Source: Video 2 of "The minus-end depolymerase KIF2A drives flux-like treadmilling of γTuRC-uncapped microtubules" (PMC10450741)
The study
The authors use purified proteins and TIRF microscopy, without cells, to test how the human kinesin-13 KIF2A acts on microtubule ends, alone and together with other proteins found at spindle poles.

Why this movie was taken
After work on stabilised microtubules, it looks at KIF2A on dynamic microtubules growing from short stabilised GMPCPP seeds fixed to the glass, with 12.5 µM soluble tubulin (pig brain), GTP and ATP, at 33 °C. Magenta is fluorescent tubulin: seeds carry more label and look bright, newly grown extensions look dimmer. Cyan is mScarlet-KIF2A. Top panel: 2 nM KIF2A; bottom panel: 20 nM; no panel without KIF2A is included. Plus and minus ends are not marked in the frames; without KIF2A, plus ends grow faster than minus ends. The printed clock (apparently min:s) runs from 00:00 to 21:02 over 264 frames, so about 4.8 s per frame. Scale bars 5 µm.

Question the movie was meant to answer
Where does KIF2A bind on dynamic microtubules, and how do the two ends of each microtubule behave at each KIF2A concentration?

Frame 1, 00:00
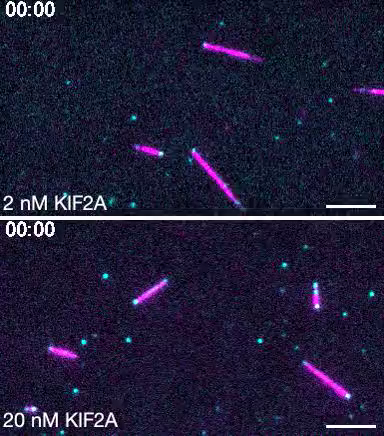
Each microtubule here is a GTP-tubulin polymer growing from a GMPCPP seed, whose nearly non-hydrolysable nucleotide keeps it from falling apart spontaneously. Soluble tubulin can add to both seed ends. Hydrolysis then leaves a GDP lattice behind a stabilising cap, and losing that cap triggers catastrophe, with shrinkage toward the seed. KIF2A does not walk like a transport kinesin. Structural work shows that it bends tubulin sharply enough to break lattice contacts [PMC6035175], so the motor competes directly with growth. The experiment asks whether that competition falls equally on plus and minus ends, and how it shifts with a tenfold rise in KIF2A.

At this moment growth has barely begun. At 2 nM, the uppermost, short and edge seeds each carry a short, dim tubulin extension at one end, and the first two hold a KIF2A spot at the other. At 20 nM, the short upright seed already bears a dim extension coated with KIF2A, plus a spot at its opposite end; the larger seeds show KIF2A at their ends but no clear extension yet. KIF2A therefore already favours ends and new lattice over the seed shaft. Isolated spots are probably motor stuck to glass. Polarity cannot be assigned yet, and one frame cannot show whether any end is growing or shrinking.

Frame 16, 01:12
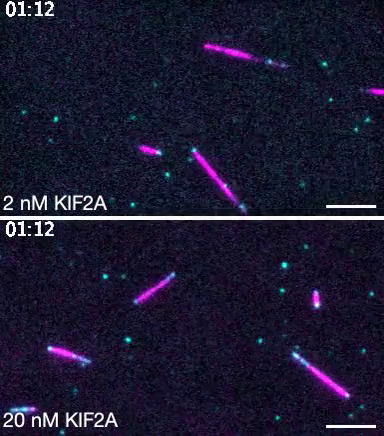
Growth has become one-sided: in both panels, seeds elongate from one end while the other stays at the seed boundary, often holding a KIF2A spot. The growing ends are probably plus ends, and KIF2A probably removes tubulin at minus ends as fast as it adds, though without a KIF2A-free panel that remains inference.

At 2 nM, the uppermost microtubule adds roughly 2.4 µm in 72 s, carrying sparse KIF2A. The short seed loses its extension between 00:38 and 00:53, and the edge microtubule shortens sharply just before 01:12. These are catastrophes, so growing ends remain dynamic.

At 20 nM, several ends gain about 1–1.5 µm, and KIF2A decorates the new lattice far more densely, so abundant lattice-bound motor does not itself stop growth. The upright seed's coated extension collapses between 00:52 and 01:02, leaving the bright seed, and its KIF2A goes with the lost lattice. Whether KIF2A triggers these catastrophes is unclear.

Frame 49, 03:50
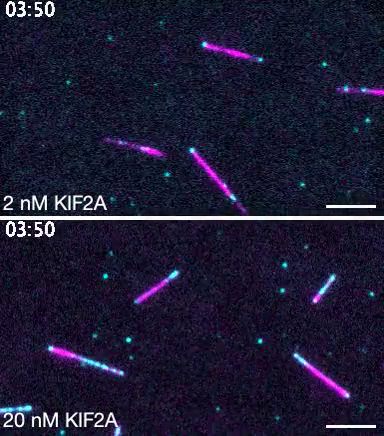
The microtubules now run through full cycles of growth, catastrophe and regrowth, each from the same seed end, while the opposite ends barely move. This repeated one-sidedness strengthens the plus-end assignment. Persistent KIF2A spots on most opposite ends fit a motor that cancels tubulin addition there, without visibly eroding the seeds.

At 2 nM, the uppermost extension reaches about 5.5 µm, then loses some 3.4 µm between 02:38 and 02:57. It stops within its lattice and edges forward again, a rescue, before a second collapse between 03:36 and 03:50 takes it almost to the seed. The short seed meanwhile regrows over 3 µm. At 20 nM, three microtubules shrink to or near their seeds by 02:33 and regrow, while the left one adds about 3.6 µm. Its rate, roughly 1.4 µm/min, resembles growth at 2 nM, so tenfold more motor does not obviously slow these ends.

At 20 nM, KIF2A coats new extensions but largely spares seed shafts, probably favouring GDP-rich lattice over GMPCPP lattice. Lattice-bound KIF2A evidently permits elongation; whether it promotes catastrophe remains unresolved.

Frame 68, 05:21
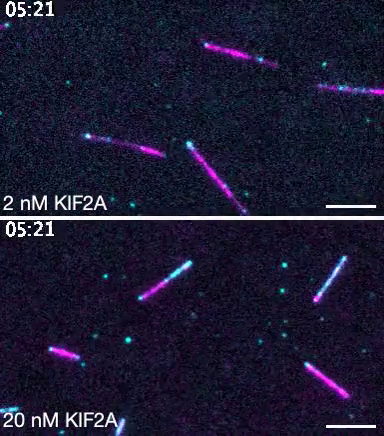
At 20 nM, KIF2A now appears to remove tubulin even from stabilised lattice at a minus end. After holding steady until about 03:50, the upper seed's non-growing end retreats about 0.5 µm in 91 s, while its opposite end grows about 1.6 µm. The left and lower-right seeds' corresponding ends still hold their places, so this erosion does not start everywhere at once.

The 20 nM left microtubule adds only about 0.5 µm by 04:38, slower than before, then loses its roughly 5 µm extension by 05:07. Its GMPCPP seed survives, with KIF2A at its minus end, so the rapid phase is probably GDP-lattice collapse after cap loss. The lower-right microtubule also returns to its seed between 04:38 and 04:52, yet the densely coated upper-right one grows about 1.4 µm/min, so coating alone does not dictate catastrophe.

At 2 nM, three plus ends advance at 1–1.5 µm/min. The long seed's KIF2A-bearing opposite end also creeps outward about 0.7 µm, suggesting incomplete minus-end suppression.

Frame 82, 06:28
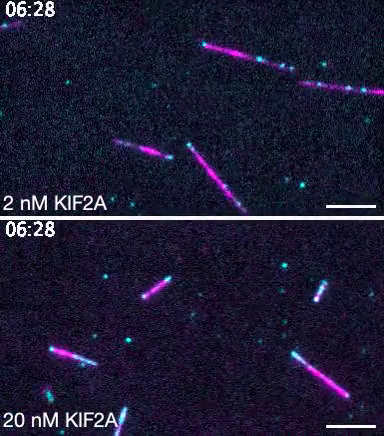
KIF2A's asymmetry sharpens: plus-end extensions repeatedly collapse and regrow, while minus ends behave differently at the two concentrations. At 2 nM, the short seed's plus end loses about 4 µm between 05:36 and 05:45, then regrows from a stub of nearly 2 µm, a rescue. Its minus end creeps out about 0.6 µm with KIF2A at the tip, and the long seed's reaches about 1 µm beyond its 03:50 position by 06:18 before starting back, so this amount of motor slows minus-end addition without always cancelling it. At 20 nM, the upper seed's minus end retreats another 0.2–0.3 µm, consistent with continued slow removal of GMPCPP tubulin.

At 20 nM, the upper microtubule's plus end stalls, then sheds about 2.7 µm between 05:55 and 06:04. The upper-right one loses about 4 µm between 05:45 and 06:04 and is regrowing by 06:28. Such speed probably reflects GDP-lattice collapse. Other plus ends advance about 1.5 µm/min at both concentrations.

At 2 nM, a lattice KIF2A spot stays put while the uppermost plus end grows 1.7 µm past it, so this motor is not tracking the tip.

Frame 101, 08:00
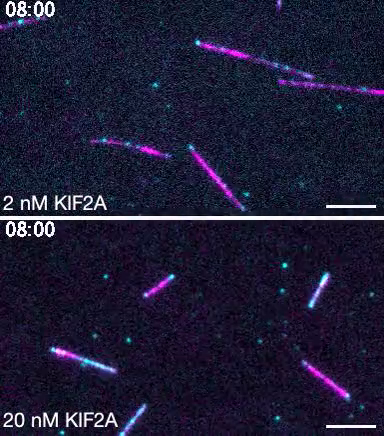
KIF2A continues to let plus ends grow, stall and collapse while opposing growth at minus ends, and the dose matters mainly at the minus end. At 2 nM, three plus ends gain about 2–2.5 µm each. The uppermost microtubule's KIF2A-tipped minus end also creeps out 0.5 µm, again showing incomplete suppression, while the long seed's gives back about 0.3 µm. The long seed's plus end loses roughly 2 µm between 06:43 and 06:57, then mostly regrows.

At 20 nM, no minus end extends, and the upper seed's keeps retreating, by about 0.25 µm. The upper plus end regrows about 1 µm and falls back to its seed just after 07:12. The densely coated lower-right plus end grows until 07:31, recedes slightly, then drops back to its seed between 07:45 and 08:00, losing most of its lattice-bound KIF2A as that lattice disassembles. The left plus end meanwhile adds 2 µm under a similar coat. The upper-right microtubule lengthens about 1.7 µm while pivoting, so its loose attachment hides which end grew.

KIF2A signal now overlies part of the left seed after a coated fragment drifts up to it between 06:28 and 06:57, so this does not overturn the lattice preference.

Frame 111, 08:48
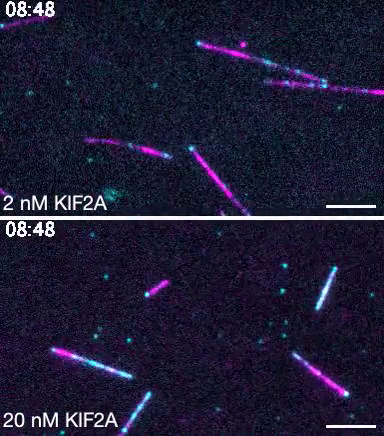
Plus-end growth dominates this interval at both doses, while KIF2A lets no minus end grow at 20 nM. At 2 nM, the edge microtubule's plus end adds about 1.2 µm and the uppermost one also advances, and the short seed's adds only about 0.5 µm. At 20 nM, the left microtubule's densely coated plus end gains about 1.7 µm, and the lower-right seed regrows about 1.3 µm, recruiting KIF2A onto its new lattice. Bulk coating therefore still coexists with fast elongation.

The exception is the 20 nM upper seed: its plus end creeps forward until about 08:28, then loses roughly 1 µm by 08:38. The KIF2A on that extension goes with it, while the minus-end spot persists. The minus end therefore seems to be a preferred KIF2A site even on bare seed, whereas plus-end signal here depends largely on the new lattice. The upper minus end slips another 0.1–0.2 µm into its seed, and the lower-right one, steady until now, shows a first shift of similar size.

KIF2A has also largely cleared from the left seed's shaft, so that signal was transient and seed-sparing still holds.

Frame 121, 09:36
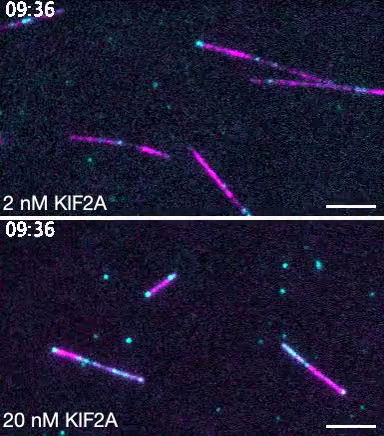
Plus-end collapse now hits the 20 nM microtubules hard, while growth continues elsewhere. The densely coated microtubule at the lower edge loses about 3 µm between 08:57 and 09:02 and has almost left the field by 09:12. The loosely held upper-right one shortens by about 2 µm between 09:12 and 09:21, tumbles, then leaves only a KIF2A-bearing remnant. The first probably lost its cap and shed GDP lattice; in the second, detachment or tilting away from the glass could contribute.

Yet coated plus ends on the left and lower-right microtubules gain about 1.2–1.5 µm, and the upper seed regrows about 1 µm, recruiting KIF2A onto its new lattice. A KIF2A coat is thus compatible with either fate. Meanwhile the lower-right seed's KIF2A-tipped minus end retreats about 0.3 µm, so a second seed is now being trimmed, and the upper one loses a further 0.1 µm or so.

At 2 nM, the edge and short-seed plus ends each add about 1.4 µm. The long seed's minus-end KIF2A spot disappears for several frames after 09:12, returns briefly at 09:40 and fades again, so occupancy there is intermittent at low dose, which may explain the slow minus-end creep seen earlier.

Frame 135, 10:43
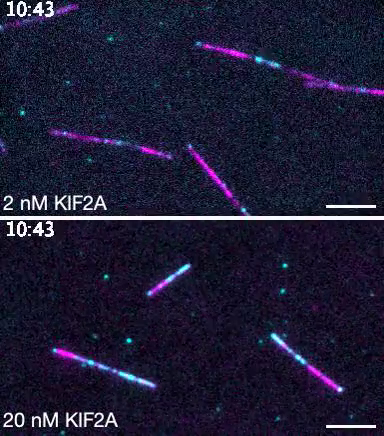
At 20 nM, KIF2A leaves plus-end growth running while it trims stabilised minus ends. The upper, left and lower-right plus ends add about 1.7, 1.2 and 1.4 µm in 67 s, and none collapses despite dense KIF2A on their new lattice. Meanwhile the lower-right seed's KIF2A-tipped minus end recedes gradually by another 0.4 µm. This steady loss, about 0.3 µm/min, supports active removal of GMPCPP tubulin, because hydrolysis-driven collapse would be far faster and should stop at the seed.

At 2 nM, the short seed's plus end grows about 2 µm. The long seed's minus end regains a KIF2A spot by 09:55 but flickers afterwards, and lies only slightly farther out, consistent with intermittent, incomplete suppression.

The 2 nM edge microtubule loses about 6 µm between 09:50 and 10:14, then regrows about 1 µm from lattice well short of its seed. That is a rescue, near where it crosses the uppermost microtubule; contact or residual GTP-tubulin could have helped, since GTP-like islands can cause rescue in other assays [PMC3260198], but the frames cannot tell.

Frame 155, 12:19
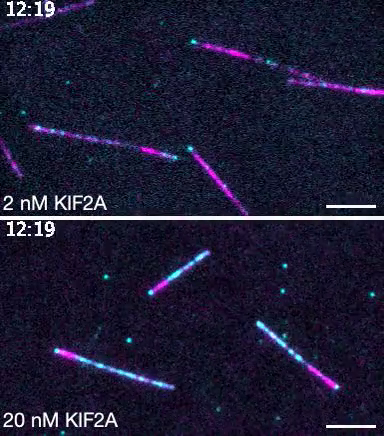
At 20 nM, KIF2A now permits net plus-end growth while trimming minus ends. All three plus ends elongate without collapse. The upper adds about 2.4 µm in 96 s and the lower-right about 1.9 µm; the left barely advances until 11:16, then grows about 1.4 µm/min, so a pause need not end in catastrophe. Meanwhile the lower-right minus end retreats another 0.5 µm or so into its seed and the upper about 0.25 µm, while the left shifts inward by no more than 0.1 µm. KIF2A spots persist at these minus ends, whereas growing plus tips are at times less coated than the lattice behind them, so KIF2A probably does not concentrate at growing plus ends. Gain at one end and loss at the other is the asymmetry needed for treadmilling.

At 2 nM, the short-seed and edge plus ends gain about 2 and 1.7 µm, the latter extending the earlier rescue. The uppermost and short-seed minus ends creep outward about 0.5 µm despite KIF2A at their tips, while the long seed's does not extend. Low occupancy probably slows addition there without reversing it, so the dose sets whether minus ends gain or lose tubulin.

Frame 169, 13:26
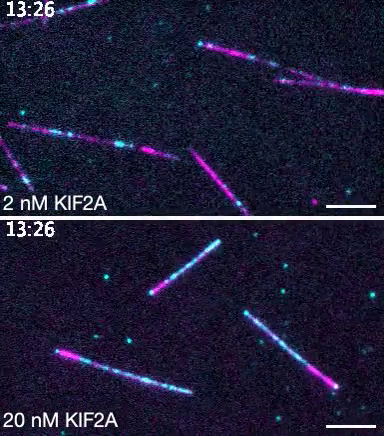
At 20 nM, plus-end growth continues without a collapse while KIF2A holds minus ends at the seed. The upper, left and lower-right plus ends each add about 1.5–2 µm in 67 s. KIF2A at the upper plus tip brightens and fades between frames while elongation proceeds, so even transient tip occupancy does not stop growth; these spots could simply be lattice-bound motor near the end. The minus ends shift inward by no more than about 0.2 µm. The lower-right one, which had been losing about 0.3 µm/min, pauses even though its KIF2A spot stays, and the upper one is almost still, so bound motor does not guarantee trimming.

At 2 nM, the uppermost microtubule's KIF2A-tipped minus end loses about 0.6 µm by 12:28, then nearly stops. It probably shed part of its slowly built extension, so low-dose minus ends can also shrink, although the frames cannot separate a brief catastrophe from KIF2A-driven removal. The short seed's minus end still creeps out about 0.2 µm while KIF2A flickers at its tip, and its plus end gains more than 2 µm. A lattice KIF2A cluster that brightens by 13:02 stays put afterwards, again showing no tip tracking.

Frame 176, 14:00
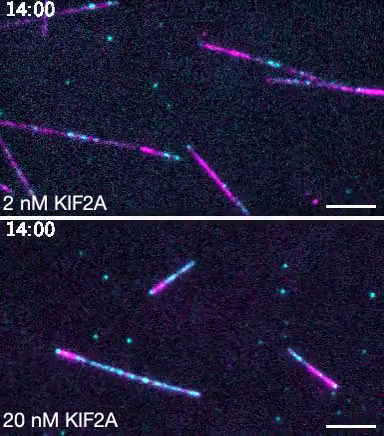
At 20 nM, the long plus-end run breaks: two densely KIF2A-coated plus ends undergo catastrophe within about 15 s of each other. The lower-right microtubule stays near full length until 13:36, then sheds about 4.3 µm by 13:50 and slows, losing another 1.3 µm or so by 14:00 with roughly 2.5 µm of extension left. The upper one holds until 13:50, then loses about 3.4 µm in 10 s. Such rates, around 20 µm/min, fit GDP-lattice collapse after cap loss. The lower-right's slowing could reflect more resistant lattice, but no regrowth shows yet. The left plus end, similarly coated, still adds about 0.8 µm, so coat alone does not set catastrophe timing. KIF2A stays at the minus ends, which barely move.

At 2 nM, the edge plus end gains about 0.9 µm and the short seed's grows out of the field. The lattice cluster noted at 13:02 has gone while its lattice persists, so KIF2A can unbind without depolymerisation. Minus-end occupancy flickers, with little length change.

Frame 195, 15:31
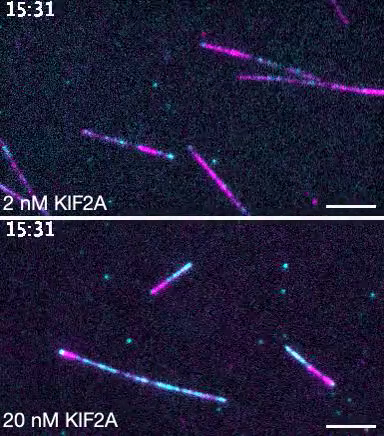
At 20 nM, both plus ends that collapsed in the last interval resume growth before the whole extension is lost. The upper and lower-right ends shrink a further 1–2 µm by 14:14, when about 1–1.5 µm of KIF2A-coated extension remains. Each then regains about 1.7 µm by 15:31 with that stub still in place, so these are rescues. KIF2A-coated lattice can therefore regrow, though the rescue trigger is unknown. The left plus end adds about 2.7 µm. Meanwhile the lower-right seed resumes its losses: its KIF2A-tipped minus end recedes gradually by about 0.4 µm. The left one slips in by about 0.15 µm and the upper one holds, supporting active but uneven trimming of GMPCPP lattice.

At 2 nM, the edge plus end gains nearly 3 µm. The short seed's plus end loses at least 7 µm between 15:02 and 15:16, then only about 1.3 µm more, and stops well short of its seed. Minus ends again alternate between gain and loss: the uppermost creeps out about 0.6 µm, holds until 15:26 under bright KIF2A and has just begun to drop back at 15:31, while the short seed's recedes about 0.5 µm.

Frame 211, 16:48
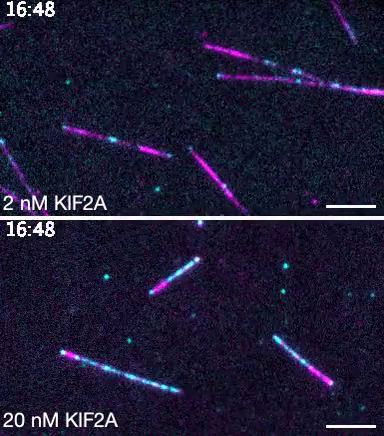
At 20 nM, the left microtubule finally undergoes catastrophe, after about 11 minutes without a recorded collapse. Its KIF2A-coated plus end gains about 0.7 µm by 16:09 and pauses until 16:24. It then loses about 5.4 µm by 16:48, a speed that fits GDP-lattice collapse after cap loss. The motor is lost with the disassembling lattice, does not visibly pile up at the retreating tip and still coats the remaining lattice. Such a long run under a dense coat shows that KIF2A tolerates plus-end growth, but not whether it raises the odds of cap loss.

The other two 20 nM plus ends extend their rescues. The lower-right adds about 1.6 µm, while the upper adds 1 µm and stalls after 16:24. Minus ends keep KIF2A and slip inward by no more than 0.2 µm, most clearly on the lower-right seed.

At 2 nM, the edge plus end gains about 2 µm and the short seed's regrows 1.9 µm from the lattice left by its collapse, another rescue. The uppermost minus end completes its setback, losing its remaining extension of roughly 0.5 µm by 15:45; KIF2A flickers at the others without clear net extension.

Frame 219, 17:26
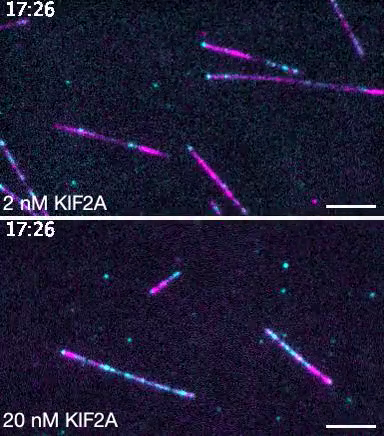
KIF2A-coated lattice at 20 nM again stops shrinking and regrows. The left plus end, which had just shed over 5 µm, is already advancing by 16:52 and gains about 1.4 µm by 17:26. Its long coated lattice, still roughly 11 µm, makes this a clear rescue. The upper plus end holds until 16:52, loses about 2.7 µm by 17:02, bottoms out near 17:07 with a short coated stub, and then recovers about 0.7 µm, another rescue. The lower-right plus end adds about 1 µm. A dense coat therefore does not commit shrinking plus ends to complete loss; whether KIF2A affects rescue is untested here.

Minus-end KIF2A can lapse briefly even at 20 nM: the upper seed's spot is nearly absent at 17:21 and still faint at 17:26, yet that end does not extend. Such a gap may be too short for visible growth.

At 2 nM, the uppermost plus end drops back at least 2 µm by 17:26, while the edge and short-seed plus ends each gain about 1 µm.

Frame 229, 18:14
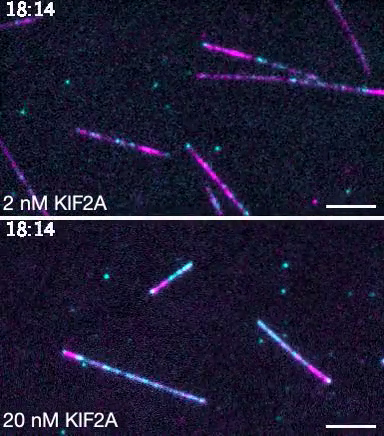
At 20 nM, KIF2A-coated plus ends carry their rescues into sustained growth while minus ends remain held. The upper plus end recovers about 1.6 µm in 48 s, confirming that its short coated stub was still competent to grow, and the left and lower-right plus ends each add about 1.3 µm. None collapses. KIF2A is again clear at the upper seed's minus end, ending the lapse near 17:21, and all three minus ends shift by no more than about 0.2 µm, so trimming is not resolved.

At 2 nM, the short seed's plus end hesitates, then loses about 2.6 µm between 17:50 and 18:00. It stops with roughly 6 µm of extension left and edges forward about 0.4 µm by 18:14, probably a rescue. Its minus-end KIF2A brightens and fades repeatedly without measurable length change, probably reflecting motor turnover. The uppermost plus end regains nearly 2 µm after its recent setback, so lattice rescue occurs at both doses and does not require a dense coat.

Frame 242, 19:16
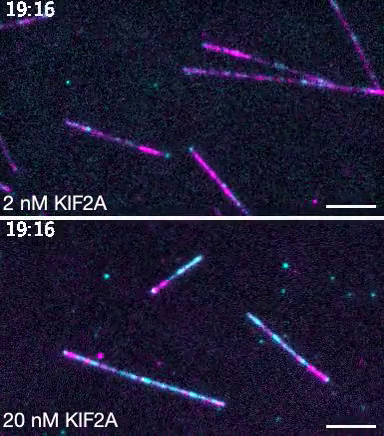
At 20 nM, KIF2A-coated plus ends keep growing without collapse. The left gains about 1.9 µm in 62 s, and the upper and lower-right about 1.2 µm each, so all three rescues have become sustained growth. Among their minus ends, the lower-right recedes about 0.2 µm further into its seed with KIF2A at its tip, while the upper and left shift inward by no more than 0.1 µm. Trimming therefore continues, but at different speeds on different seeds.

At 2 nM, the long seed's minus end recedes about 0.4 µm, mostly by 18:47, then nearly holds with KIF2A still at its tip. It probably lost the dim extension built up earlier and slowed at the more resistant GMPCPP lattice, so low-dose minus-end gains remain reversible.

The 2 nM edge and short-seed plus ends add roughly 1.3–1.4 µm, the latter confirming its rescue, and the uppermost one also advances. Catastrophe also continues there: the microtubule entering beside the long seed withdraws at least 2 µm between 19:07 and 19:16.

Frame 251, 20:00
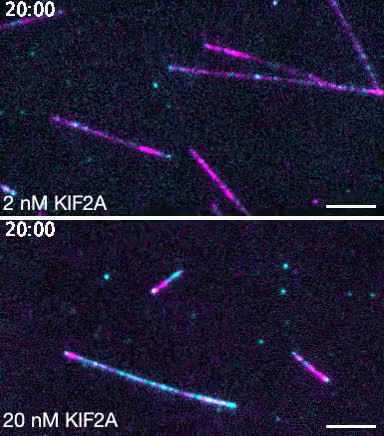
Two KIF2A-coated plus ends at 20 nM go from near-stall to catastrophe almost together. The lower-right end adds only about 0.4 µm by 19:40 and starts slipping back. Between 19:45 and 20:00 it loses roughly 6 µm, leaving about 2 µm of thinly coated extension. The upper end, also barely advancing, sheds about 2.7 µm over the same period and keeps a coated stub. Slowing before rapid loss suggests that their caps had weakened. The near-synchrony resembles 13:50, but two microtubules cannot separate a shared cause from coincidence.

KIF2A does not build up consistently at these tips beforehand: the lower-right tip is less coated at 19:40–19:45 than at 19:21. The left plus end meanwhile gains about 1.1 µm (1.5 µm/min) and ends with strong tip KIF2A, so tip signal does not predict collapse. Minus ends retain KIF2A without resolvable trimming.

At 2 nM, the edge and short-seed plus ends each add about 1.4 µm. The long seed's minus-end KIF2A flickers on and off without length change.

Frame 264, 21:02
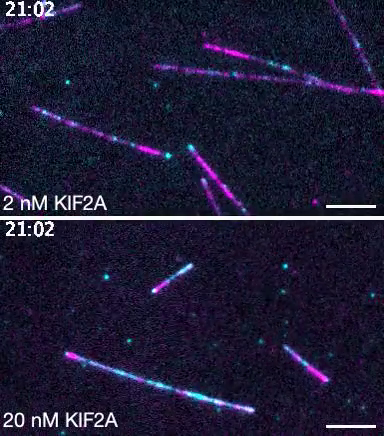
KIF2A-coated lattice at 20 nM is rescued once more. The upper plus end, which had just collapsed, loses about 0.5 µm more by 20:04 and then regains roughly 1.6 µm from its coated stub by 21:02; the lower-right one loses nothing further and regains about 1.1 µm. The left plus end adds about 1.8 µm. All three minus ends move inward by only about 0.1 µm or less, although KIF2A there dims at times.

At 2 nM, the short seed's plus end gains about 2.2 µm and the edge microtubule's about 1.5 µm. The microtubule beside the long seed re-enters after its withdrawal. The short seed's minus-end KIF2A is nearly absent at 20:52 and bright again at 21:02 without clear length change, probably reflecting motor turnover.

Across the movie, KIF2A permits dynamic plus ends despite dense lattice binding, while minus ends gain and lose tubulin slowly at 2 nM and are trimmed, unevenly, by 1.7–2.9 µm at 20 nM. Whether KIF2A changes plus-end catastrophe or rescue here needs a motor-free control.

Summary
Microtubules grow from GMPCPP seeds by adding GTP-tubulin, and probably collapse when their GTP caps fail. Faster-growing ends, taken as plus ends, elongate at about 1–1.6 µm/min in both panels. They shrink at roughly 13–30 µm/min (for example 14:00, 16:48 and 20:00 at 20 nM) and are often rescued (17:26, 21:02). KIF2A, which probably bends terminal tubulins loose, acts most visibly at the opposite ends. At 2 nM, three minus ends creep out about 1–1.5 µm at different times, then lose some or all of that gain: the long seed's peaks by 06:18, the uppermost near 12:09 and again at 15:26, the short seed's near 13:26.

At 20 nM, the three lasting minus ends retreat into the seeds. From 00:00 to 21:02 the upper, left and lower-right seeds lose roughly 2.0, 1.7 and 2.9 µm, while spots fixed to the glass shift by only about 0.1 µm, so drift cannot explain it. Meanwhile, the left plus end builds more than 18 µm of densely coated lattice.

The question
Partly. At 2 nM, KIF2A binds minus ends intermittently and new lattice sparsely; at 20 nM, it occupies minus ends almost continuously and coats new lattice densely, with no consistent plus-tip tracking. Plus ends remain dynamic at both doses. Minus ends slowly gain and lose tubulin at 2 nM, but at 20 nM show no sustained growth and even lose stabilised seed. The end asymmetry and its dose dependence are clear. Polarity is inferred from growth, few microtubules are shown, and without a KIF2A-free panel the movie cannot tell how much KIF2A changes minus-end growth, plus-end growth, catastrophe or rescue. In another reconstitution, KIF2A alone moderately raised plus-end catastrophe at 5 nM but not at 2.5 nM [PMC11617872], so an effect at 20 nM is plausible.

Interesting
1. Seed trimming is uneven at 20 nM. The upper seed holds until about 03:50, loses 0.2–0.3 µm/min until about 11:30, then nearly stops. The lower-right seed holds until about 08:00, loses about 0.3 µm/min until 12:19, pauses for a minute, then loses about 0.2 µm/min until 19:16. The left seed loses about 0.1 µm/min from 05:21 on. KIF2A signal at these ends stays similar throughout, so occupancy alone does not set the rate; lattice defects or damaged protofilaments might. Confident in the retreat, unsure of the cause. Test: correlate retreat with lattice structure, and repeat with an ATPase-dead mutant.

2. KIF2A coats extensions about fourfold more brightly than seed shafts (12:19, 21:02), perhaps sensing nucleotide-dependent lattice structure. Fairly confident in the pattern; seed labelling or surface attachment could contribute. Test: compare equally labelled GDP and GMPCPP lattices.

3. Shrinking plus ends at 20 nM often stop within coated lattice and regrow (17:26, 21:02). KIF2A may simply tolerate rescue, or influence it. Confident in the clearest events, not in a KIF2A role, since rescue also occurs at 2 nM. Test: measure rescue frequency from zero KIF2A upward.

